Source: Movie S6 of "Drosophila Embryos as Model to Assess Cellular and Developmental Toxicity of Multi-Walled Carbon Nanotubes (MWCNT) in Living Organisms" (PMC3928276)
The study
The authors inject multi-walled carbon nanotubes into early Drosophila embryos, at the syncytial blastoderm stage when all nuclei share one cytoplasm, and test what the nanotubes do to cells and development in the living embryo.

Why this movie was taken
It is one of a set comparing injected materials; companion movies show solvent alone (10% DMSO) and nanotubes labelled with the red dye DiI. Here the embryo received 1 mg/ml unlabelled nanotubes in 10% DMSO and water, so the nanotubes carry no fluorescent label. Nuclei and chromosomes are green (YFP-tagged histone H2, GAL4-V2h/UAS-YFP::HistoneH2). Single panel, live confocal recording; the injected side is on the right, the other half was not injected. Recording starts 15 min after injection, one frame every 30 s. The caption says 2 h are covered, but the file's frame count suggests less, so the total duration is uncertain. Scale bar 10 µm.

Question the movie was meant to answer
How do the nuclei behave over time after nanotube injection, and does the injected side differ from the non-injected side?

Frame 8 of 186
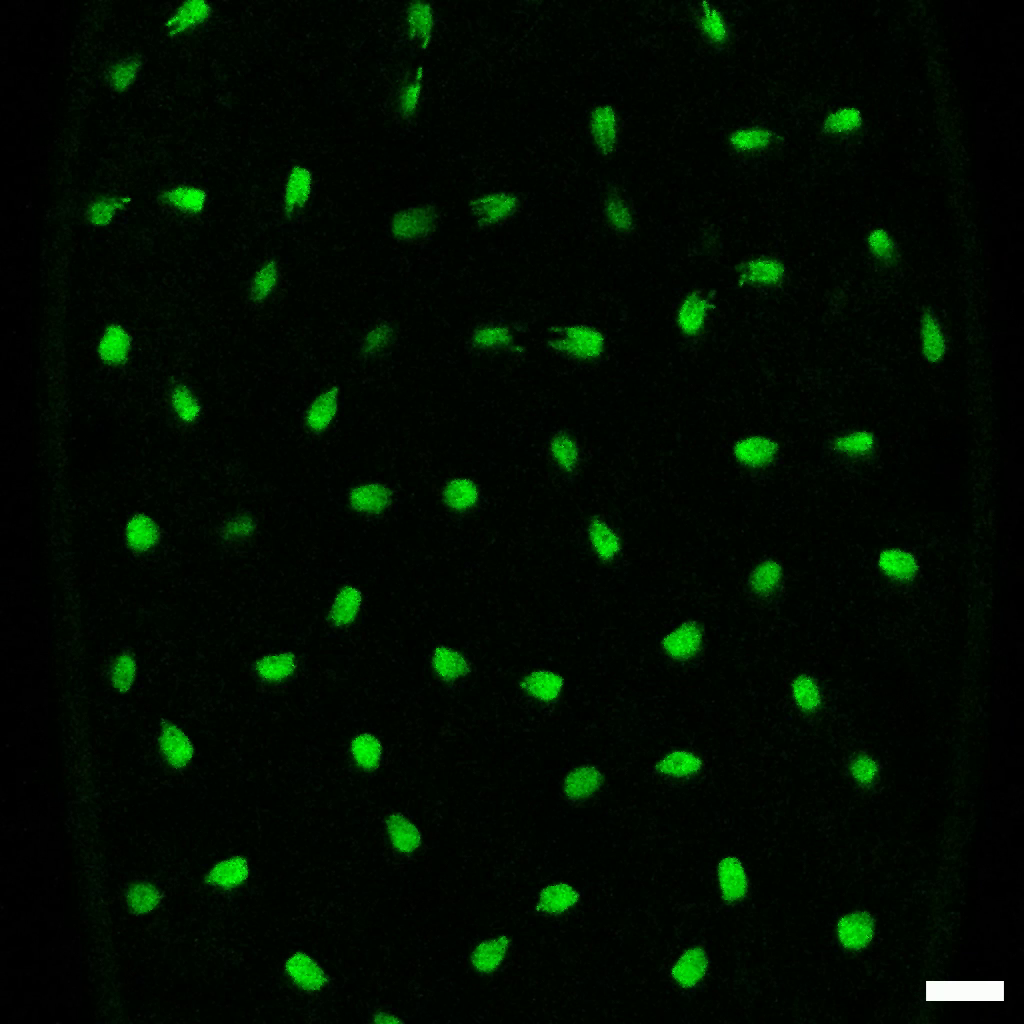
The system is a Drosophila embryo at the syncytial blastoderm stage, when nuclei share one cytoplasm and divide in rapid, near-synchronous rounds just beneath the surface. Normally these cycles run on maternal stores, alternating S phase and mitosis without gap phases. Cdk1 activity sweeps through the cytoplasm as waves, while microtubules and actin keep the nuclei evenly spaced. Histone H2-YFP reports chromatin, so the movie tests whether injected nanotubes disturb segregation, timing or spacing; the nanotubes themselves are invisible.

The nuclei start at metaphase, while the array drifts 7–9 µm along the embryo's long axis, then split about two minutes in. By about 18 minutes after injection they are leaving mitosis as a graded wave. Toward one end, sister sets are still in late anaphase, with arms trailing; in one clear pair they point toward each other about 10 µm apart. Toward the other end, where a figure on the injected flank split first, chromatin has gathered into compact ovals, consistent with telophase. The wide spacing suggests an early round, probably the division into cycle 11.

The trailing arms look like ordinary anaphase, with no obvious persistent bridges. A few very faint, small round bodies below the surface on both flanks stay uncondensed; they may be yolk nuclei or nuclei lost before recording. I see no clear injected-side defect yet.

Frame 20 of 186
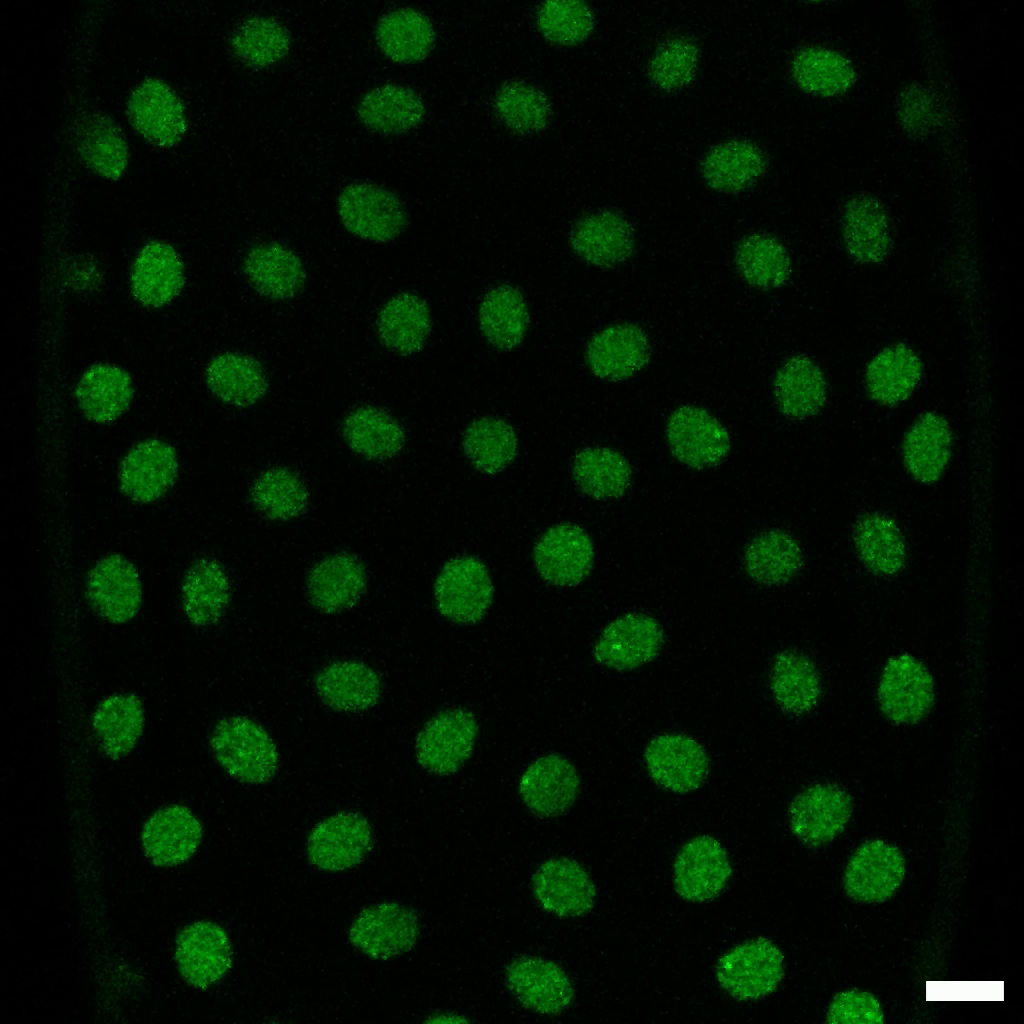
The nuclei have passed through an interphase of about five minutes and are probably starting to condense their chromosomes for the next division. Histone H2-YFP first loosens from compact telophase masses, then fills smooth, dimmer nuclei that round up from roughly 5 to 8 µm long. The dimming fits the same chromatin spreading through a larger volume. Swelling probably reflects import through the rebuilt nuclear envelope while S phase copies the DNA, although replication is not reported here.

Right after mitosis the whole array surges about 15–18 µm within a minute toward the end that divided first, then creeps 6–7 µm back during interphase. Collective movement along the long axis after anaphase is known from other embryos (PMC3813724), so it need not come from injection.

In the last minute or two the chromatin turns granular, with bright puncta, as expected when Cdk1 activity rises and early prophase begins. The region that left mitosis first also enlarged first, but the laggards have nearly caught up, so the earlier phase difference was a short delay, not an arrest.

Nuclei that dimmed after division become clear again and keep their spacing, with no obvious fused sisters or lost nuclei. Both lateral halves progress alike, so this interphase still shows no injected-side defect.

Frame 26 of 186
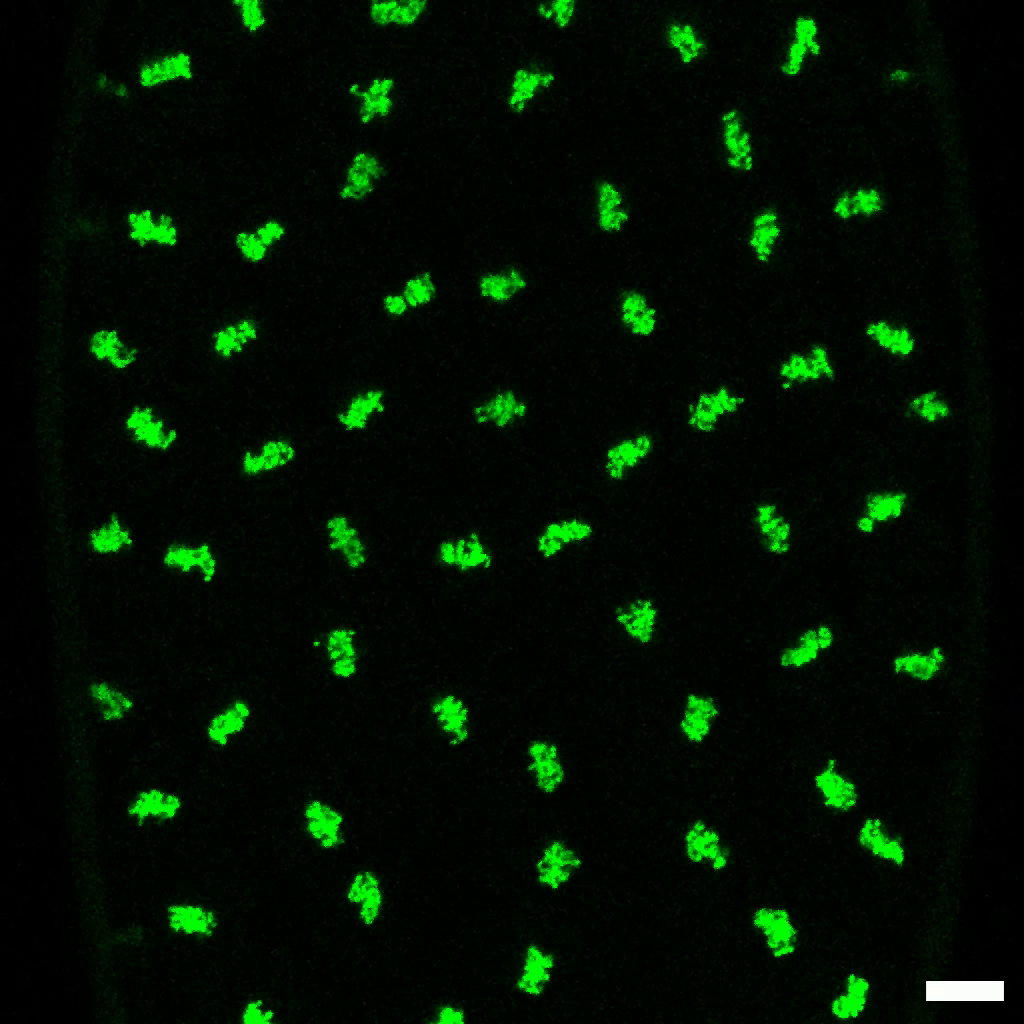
The nuclei have entered mitosis and are gathering their chromosomes onto metaphase plates, confirming the prophase onset suspected earlier. Over about two minutes the granular H2-YFP signal coarsens into separate threads, as expected from condensin-driven compaction under rising Cdk1. Then, within roughly a minute, the round nuclear outlines give way to irregular clusters and bars about 6 µm long. The envelope has probably opened enough for microtubules to capture the kinetochores. Most plates are seen edge-on, so their spindles probably lie parallel to the surface, which would keep both daughters in the cortical layer.

Nuclei along the non-injected flank and toward one end condense and align first, while central ones lag by about 30 to 60 s. Part of the injected flank also lags, but other nuclei there are among the leaders, so a travelling Cdk1 wave explains this better than nanotube toxicity. Several plates remain ragged, and one has a small detached dot, probably a late-congressing chromosome. Both sides reach alignment, with no sign of mitotic-entry arrest.

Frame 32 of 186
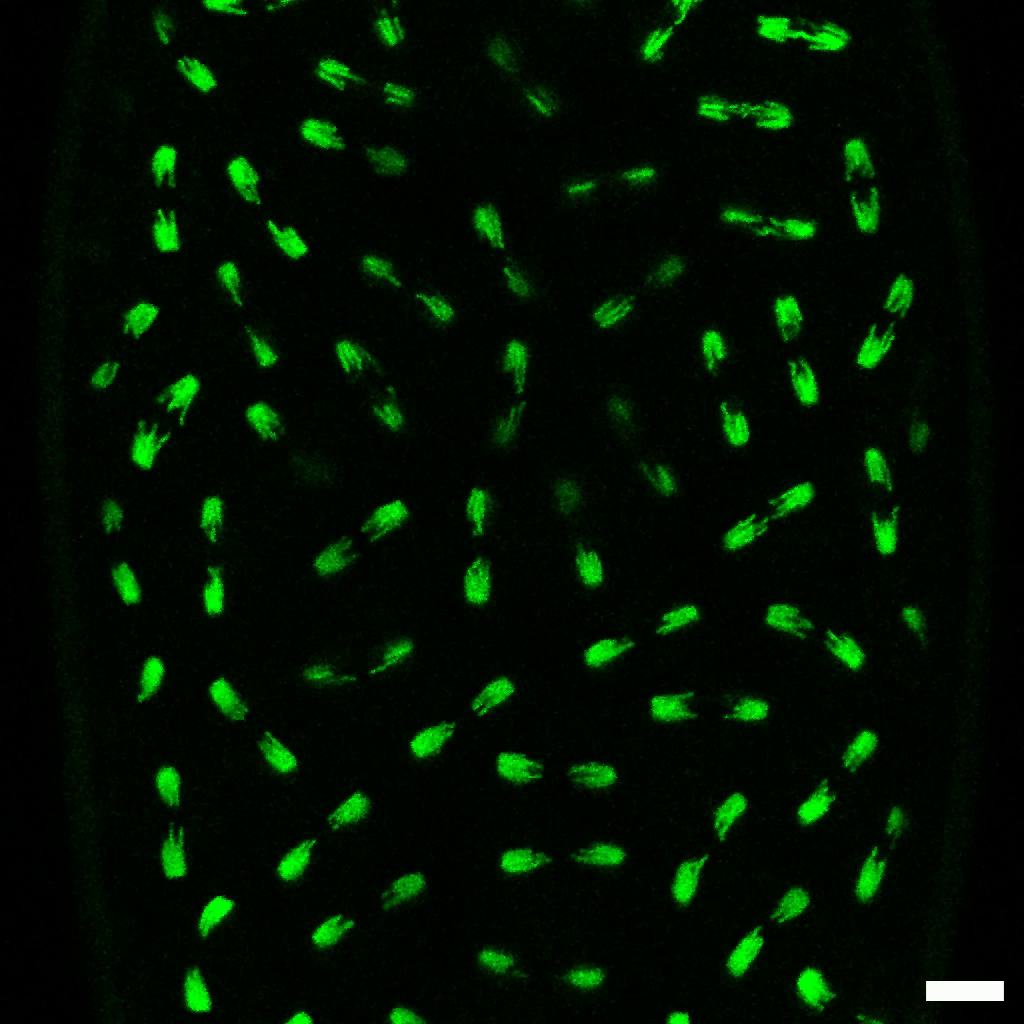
The nuclei hold at metaphase for about two minutes, then release their sister chromatids in a rapid anaphase wave. Their plates change little at first, and the detached chromosome dot disappears within one frame, so it probably joined its plate. Once kinetochores are attached, APC/C normally triggers separase to cut cohesin; microtubule shortening and spindle elongation then pull the sets apart. Here H2-YFP plates split into paired combs, and many sister sets stand about 9 µm apart within a minute, with arms trailing.

The wave starts toward one end, including a nucleus on the injected flank, and crosses the field in about a minute. Near the far end the injected half splits last: its nuclei are still plates when several opposite have opened, about 30 s earlier. Some of them still have chromatin spanning their sister sets; this probably reflects earlier anaphase, though persistent bridges need checking.

Most daughters remain in the focal plane, supporting surface-parallel spindles, though some partners are dim. Anaphase recurs after about 10 minutes, plausible for cycle 11, so injection has not stopped the oscillator.

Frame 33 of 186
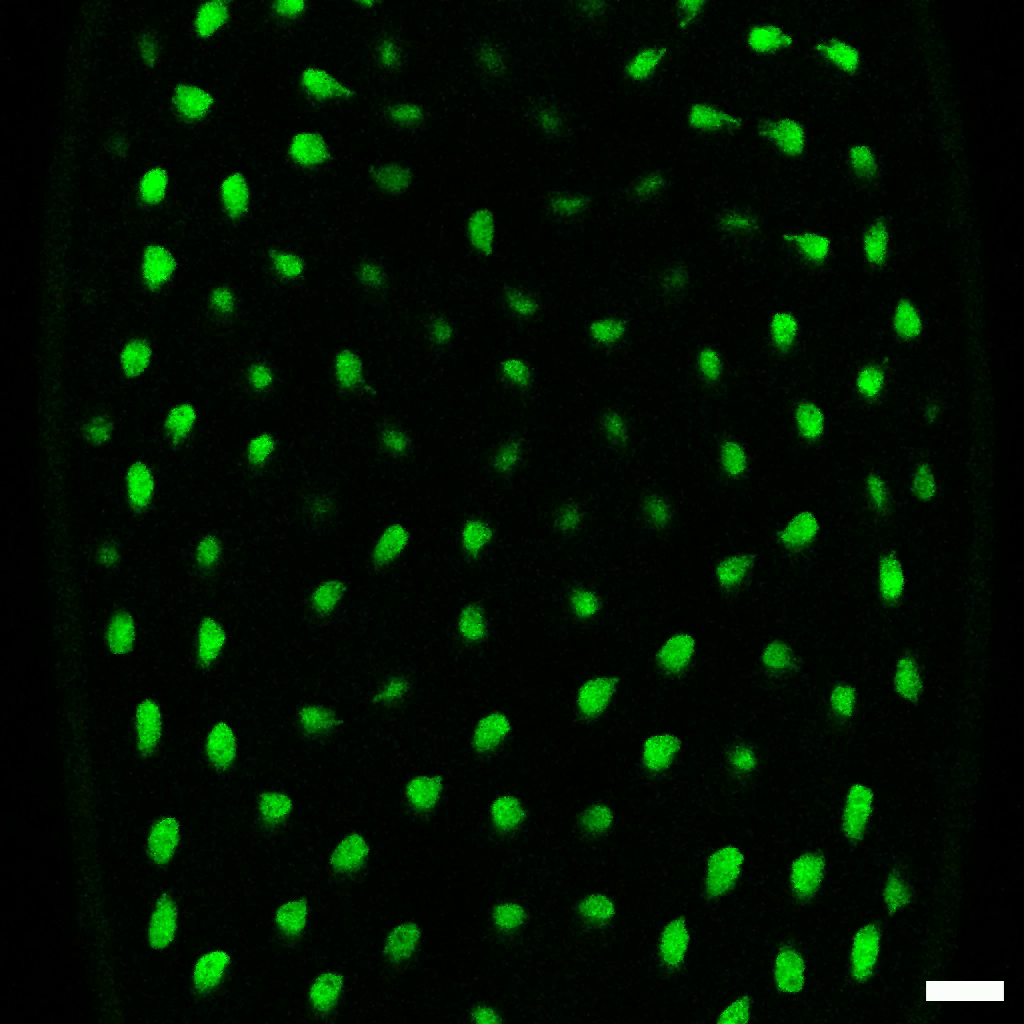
The nuclei pass from anaphase to telophase within 30 s, as each sister set pulls in its trailing arms. The H2-YFP combs become smooth compact masses, mostly 4–7 µm long, and many sisters move from about 9 to 11 µm apart, so the spindles are probably still elongating. Falling Cdk1 activity and returning phosphatase activity normally let chromosomes coalesce and an envelope re-form, though neither is labelled here.

The late pairs on the injected half have come apart, leaving short tails pointing back toward their sisters. Their spanning chromatin was therefore mostly delayed anaphase, not lasting bridges.

The whole nuclear array also shifts toward the end that led the wave, by about 6 µm there but much less at the lagging end. Such flows are known in syncytial embryos, probably from elongating spindles pushing against a shared cytoskeleton. Several central nuclei remain dim and may lie deeper or on a tilted spindle; whether they return to the cortex needs checking.

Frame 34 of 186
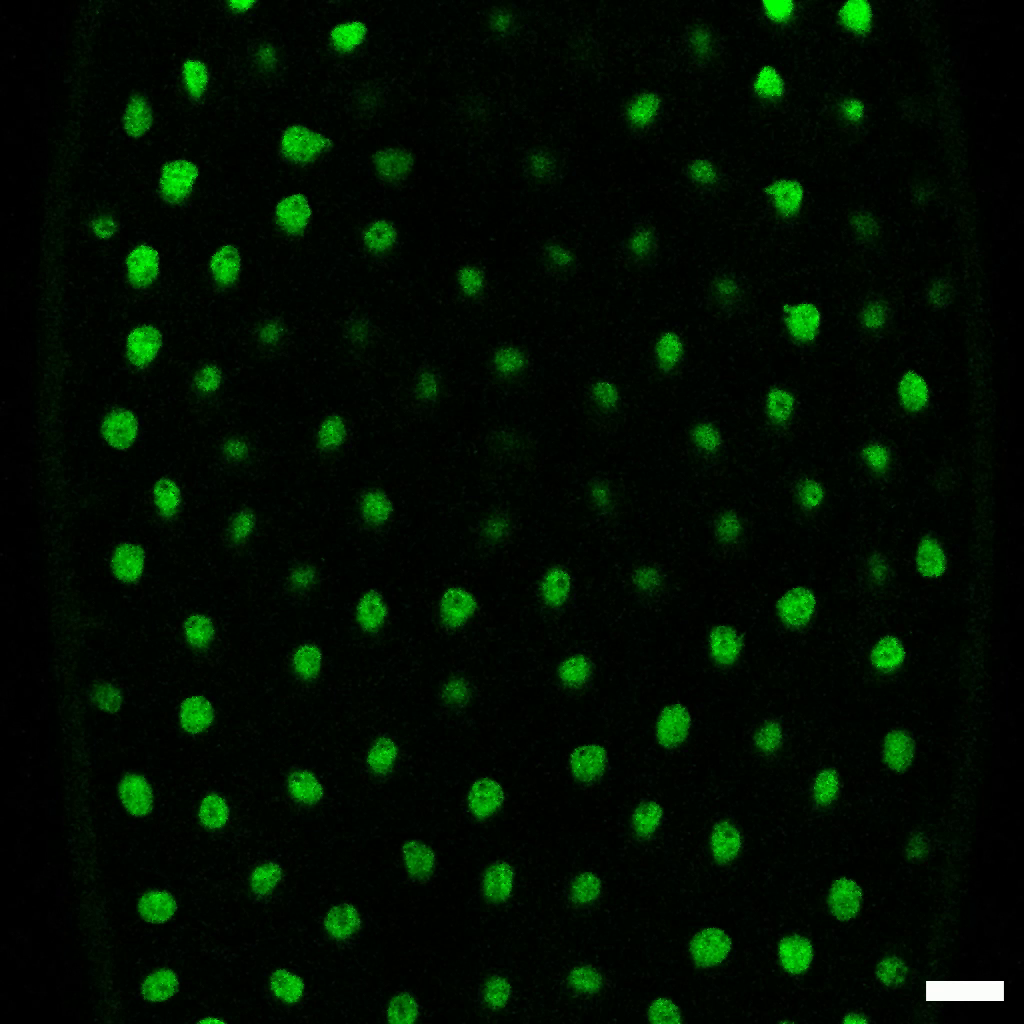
The nuclei move from telophase into early interphase, as H2-YFP masses become rounder, dimmer and mottled within 30 s. Their chromatin is beginning to decondense, probably inside a resealing envelope. Small dark gaps inside many nuclei may be spaces between chromosome sets that have not fully merged. Most tails are gone; a few nuclei nearer the lagging end, on both halves, keep a short nub. This again argues against lasting bridges.

The array now flows faster, about 8–10 µm toward the wave-leading end. Nuclei at the lagging end have joined in, so motion that was graded is nearly uniform. The embryo's flanks barely move sideways, which fits cytoplasmic or cortical flow but cannot exclude whole-embryo sliding along its axis. In other syncytial embryos, post-mitotic flow often follows actomyosin and spindle activity.

Many central nuclei remain dim, and several nuclei on both halves dim further, perhaps from a change in depth as well as decondensation. No injected-side defect stands out.

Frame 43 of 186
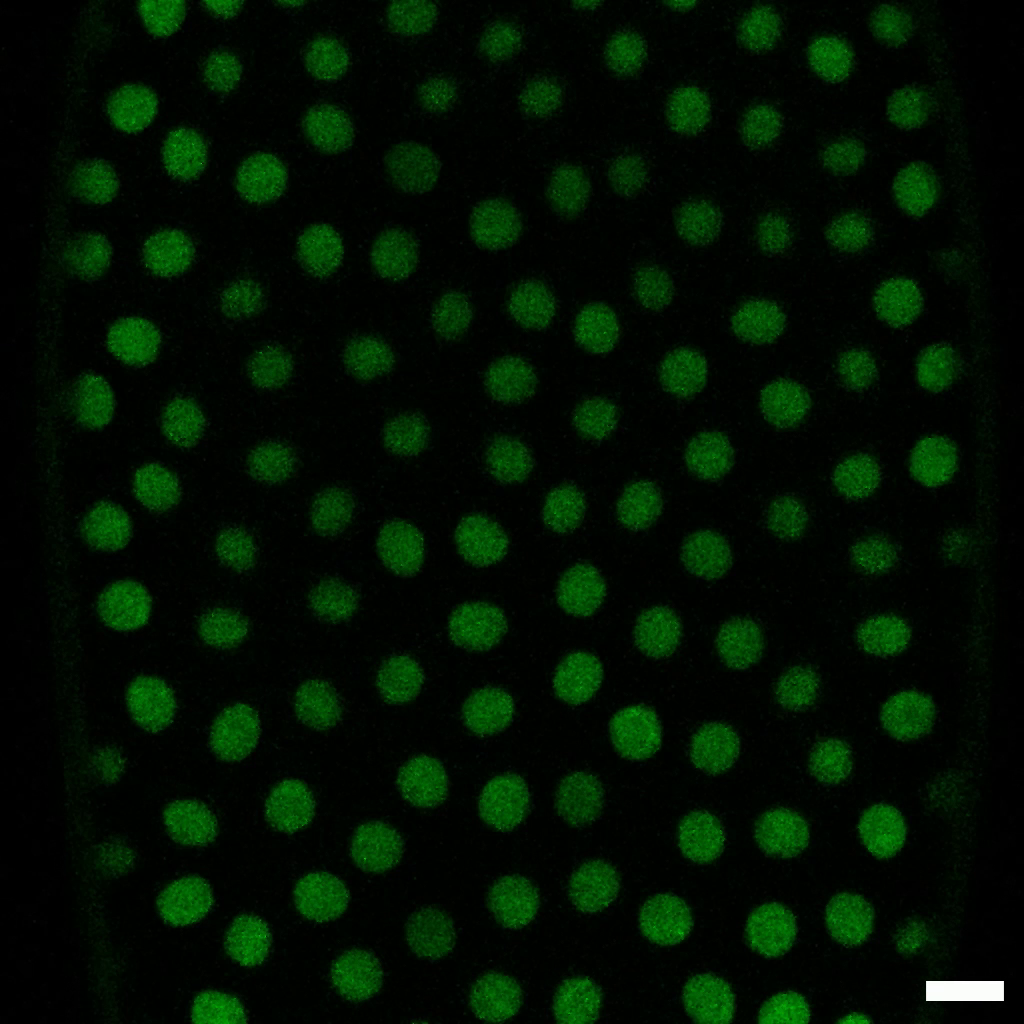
The nuclei have rebuilt into interphase nuclei and are probably copying their DNA. Over about 3.5 minutes, the H2-YFP masses grow from about 4-5 µm to smooth, dimmer discs of 6-7 µm. The mottling and nubs disappear early, and swelling continues steadily. Chromatin is probably decondensing as nuclear import inflates each nucleus; no granularity yet signals prophase.

The array reverses its flow. After a last push of about 1–3.5 µm toward the end that divided first, nuclei travel roughly 12-14 µm back toward the lagging end, undoing much of the post-anaphase shift, while the embryo's outline stays put. Other syncytial embryos also show collective movement along the long axis after mitosis (PMC3813724); spindle pushing and recoil of the cortical cytoskeleton could explain it, although sliding inside the eggshell remains possible.

Most dim central nuclei now appear clearly, so they had probably been below the focal plane rather than lost. Both halves have similar numbers of well-spaced, similarly sized nuclei, with no visible injected-side defect.

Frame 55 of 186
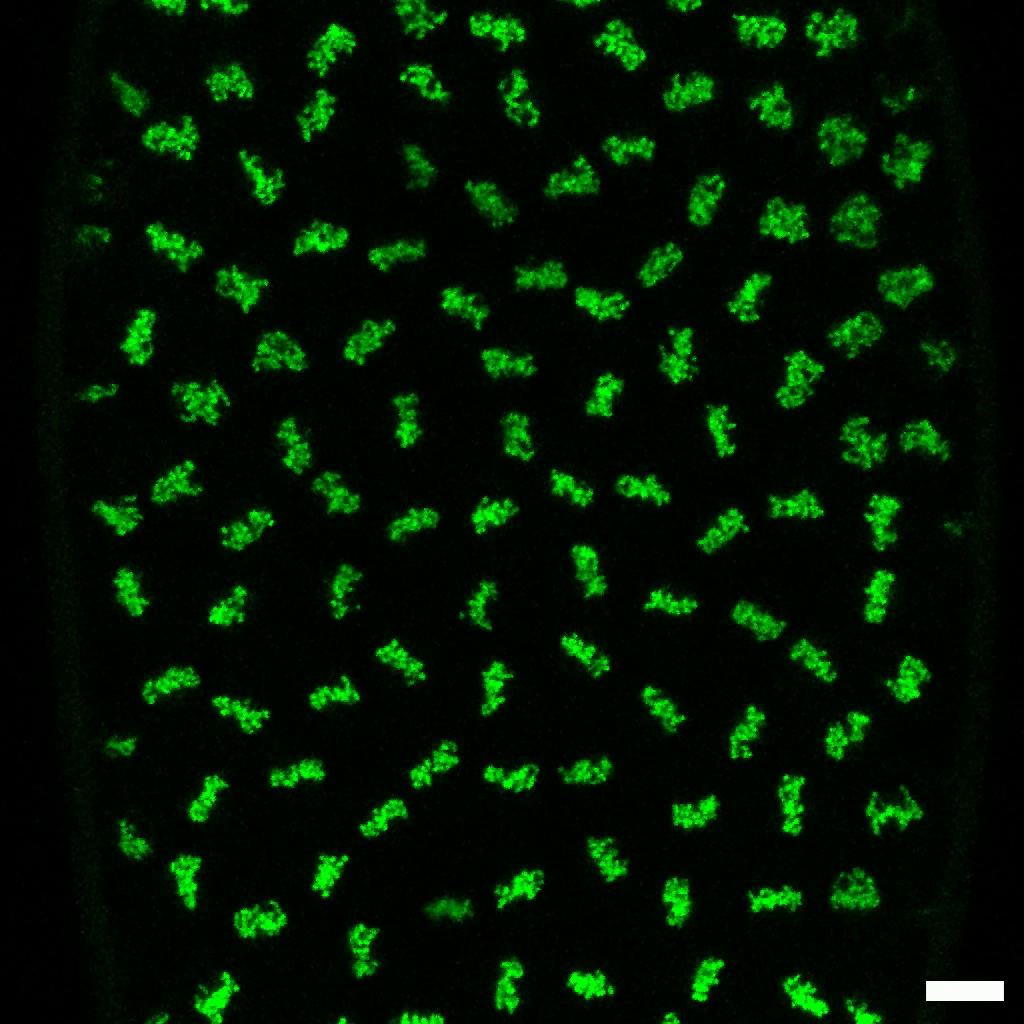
The nuclei finish interphase and enter mitosis again. H2-YFP stays smooth for about two minutes, gains peripheral puncta, then coarsens into threads over roughly three minutes as chromosomes condense inside round nuclei. Within the last minute, most round outlines give way to brighter, compact bars, as expected if envelopes open and spindles gather the chromosomes. The same stage took roughly 12 minutes to recur, against about 10 minutes between the earlier anaphases. Cycles normally lengthen here, as nuclei multiply and Chk1 slows Cdk1 activation, so this need not be toxicity.

The array has nearly stopped flowing. Two nuclei stay dim yet still condense, so they probably lie deeper rather than being arrested.

For the first time at mitotic entry the injected flank lags noticeably: a cluster near one end keeps round, ring-like chromatin, and one figure farther along has splayed arms. A few ragged nuclei also occur on the non-injected half. A Cdk1 wave or mild nanotube delay could explain this; prompt alignment would argue against arrest.

